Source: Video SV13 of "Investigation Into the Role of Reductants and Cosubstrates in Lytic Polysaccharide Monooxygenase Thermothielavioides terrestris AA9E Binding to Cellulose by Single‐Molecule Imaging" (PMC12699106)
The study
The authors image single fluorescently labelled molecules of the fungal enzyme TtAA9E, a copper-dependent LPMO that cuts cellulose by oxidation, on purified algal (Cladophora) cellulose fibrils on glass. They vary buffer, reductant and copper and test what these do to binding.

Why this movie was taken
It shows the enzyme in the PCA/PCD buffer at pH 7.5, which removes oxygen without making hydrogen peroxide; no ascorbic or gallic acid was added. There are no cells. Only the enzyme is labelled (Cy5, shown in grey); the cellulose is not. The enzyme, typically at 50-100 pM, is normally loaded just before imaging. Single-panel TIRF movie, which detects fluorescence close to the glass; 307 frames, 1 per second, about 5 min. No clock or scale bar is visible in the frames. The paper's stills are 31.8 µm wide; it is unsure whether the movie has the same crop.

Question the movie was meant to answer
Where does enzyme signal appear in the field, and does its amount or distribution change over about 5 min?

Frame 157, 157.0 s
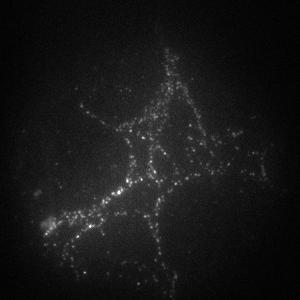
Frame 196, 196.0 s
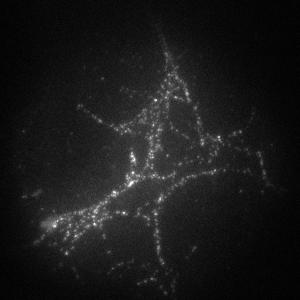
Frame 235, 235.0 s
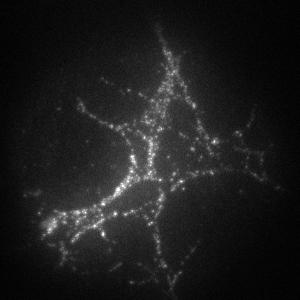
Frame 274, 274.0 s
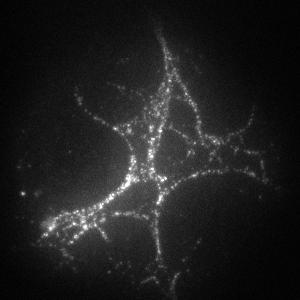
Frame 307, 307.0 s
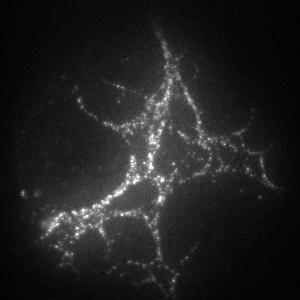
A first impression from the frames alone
One stretch repeatedly goes dark above a recurrent, sharply bounded bright stump. The upper part of the strand is dark at 196, 245, 254 and 280 s and beaded at 202-237 and 272-274 s. The lower part stays densely lit and ends at nearly the same height at 196, 245, 254 and 280 s. Random emptying of a uniform fibril should give gaps at varying positions, so a recurrent boundary suggests a structural change there: a bundle thinning to one fibril, a crossing, or a hinge beyond which a segment lifts out of the evanescent field. The unchanged course on refilling argues against lasting cutting.

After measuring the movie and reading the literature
Thin strand flickers where a cellulose bundle narrows
One strand of cellulose seems to switch off above a bright stump, but it is best read as a permanently thinner strand holding only about 6-12 enzymes, so ordinary coming and going of molecules sometimes leaves it nearly dark.

Limits first: one strand in one field; cellulose was not stained and height was not measured, so "thinner" is inferred from enzyme signal. Of four other movies of this field, two show the boundary, one does not, and one binds too little enzyme to judge.

Within those limits the first reader saw something real. A kymograph shows a fixed step in enzyme occupancy at the top of the bright stump. It is there in the earliest frames, and in frames 189-307 78% of single-frame edges lie within a few pixels of it. The upper part drops below 60% of its mean in three short episodes, around 196, 246 and 255 s, 8 of 119 frames. Frame 280 is only mildly low. The edge stays put when the strand is well filled, so darkening does not create it.

The best control is the shared network. In SV11 (same buffer) and SV10 (ascorbic acid, dense binding) all six time blocks of each movie place the edge at 32-34 pixels. In SV10 the upper strand is always lit, unresolved in width, and broadens into a bundle. This favours the reader's bundle-thinning option over the hinge; upper-strand spots are also as sharp as elsewhere, and parts of the strand do not dim together. SV9 speaks against: its blocks give 25-31 pixels and unstable ratios, though its mean width narrows too.

Is random binding enough for the flicker? I estimate about 6-12 molecules on the upper part. With the paper's 14 s and 60 s stays and SV10 as template, simulations cover the observed fluctuation and dark episodes, and four other thin strands flicker comparably. A uniform fibril scatters the edge about three times too widely. The fit is not perfect: at the lowest brightness the deepest dip is too deep, and in SV11 the edge is steadier than simulated. Dye blinking was not separated from unbinding.

The paper shows the thin strand joining the bundle in Fig 4C without comment. The same laboratory's earlier AFM found single fibrils of 3-6 nm and bundles above 10 nm in this preparation. The likely answer is ordinary: a fixed bundle-to-strand transition sampled by few molecules. The practical lesson, from this one strand, is that sparse binding can make continuous cellulose look broken.

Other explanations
Upper segment lifts out of the evanescent field: about 4%. Against: always lit in SV10; upper-strand spots are sharp and bright (sigma 1.15 px, amplitude 87, n=40) and the sigma fit detects defocus (2.77 against 1.25 px); thirds of the strand fluctuate almost independently (r 0.13-0.33). Not tested directly: height.
Uniform fibril emptying at random: <2%.
Smooth linear fall: about 6%; simulated edge sd 5.7-6.7 against 2.9, below the 90% range at all three brightnesses. But SV10/SV11 edges span about 3 px sigma, so a short taper is possible and is part of my reading.
Dye blinking (no Trolox in PCA/PCD): may add to flicker, about 10% as a substantial contributor; not separated from unbinding, and it cannot by itself place a fixed edge.
Special high-affinity tip: about 5%; excess 1.2-1.4 fold over SV10 but cap-ratio p 0.10-0.21.
Cutting: <1%; strand refills and the boundary recurs in other movies; no oxidised sugar without ascorbic acid in bulk.
Focus or drift: <2%.

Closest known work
PMC6969433 (opened, nearest; same lab and algal cellulose): AFM shows single fibrils of 3-6 nm and common bundles >10 nm; enzymes trace fibrils with mostly 14-15 s stays. Same ingredients; it uses Cel7A and I found no per-strand boundary in the passages read. Left as new: only the measured edge on this one strand.
PMC12699106 (opened, source): same field and binding times; boundary visible in Fig 4C, not analysed.
PMC12305204 (opened, passages): sparsely labelled actin looks mottled, partly from random binding, partly from structure; same logic, other polymer.
PMC8390518 (opened, passages): single-molecule Cel7A; nothing on thickness boundaries in passages read.
PMC5638905 (abstract only): AFM of LPMO on cellulose.

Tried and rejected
Hinge/lifting by spot width and synchrony. Uniform and linear occupancy. Strand-stump exchange: correlation only -0.13. Other thin strands, 4 strands: CV 0.17-0.45, dark-frame fraction 0-0.23, so this strand (0.30, 0.07) is typical. Tip affinity: not significant. SV9 as a replicate: failed. First control script crashed at the SV9 edge fit; rerun in a check.

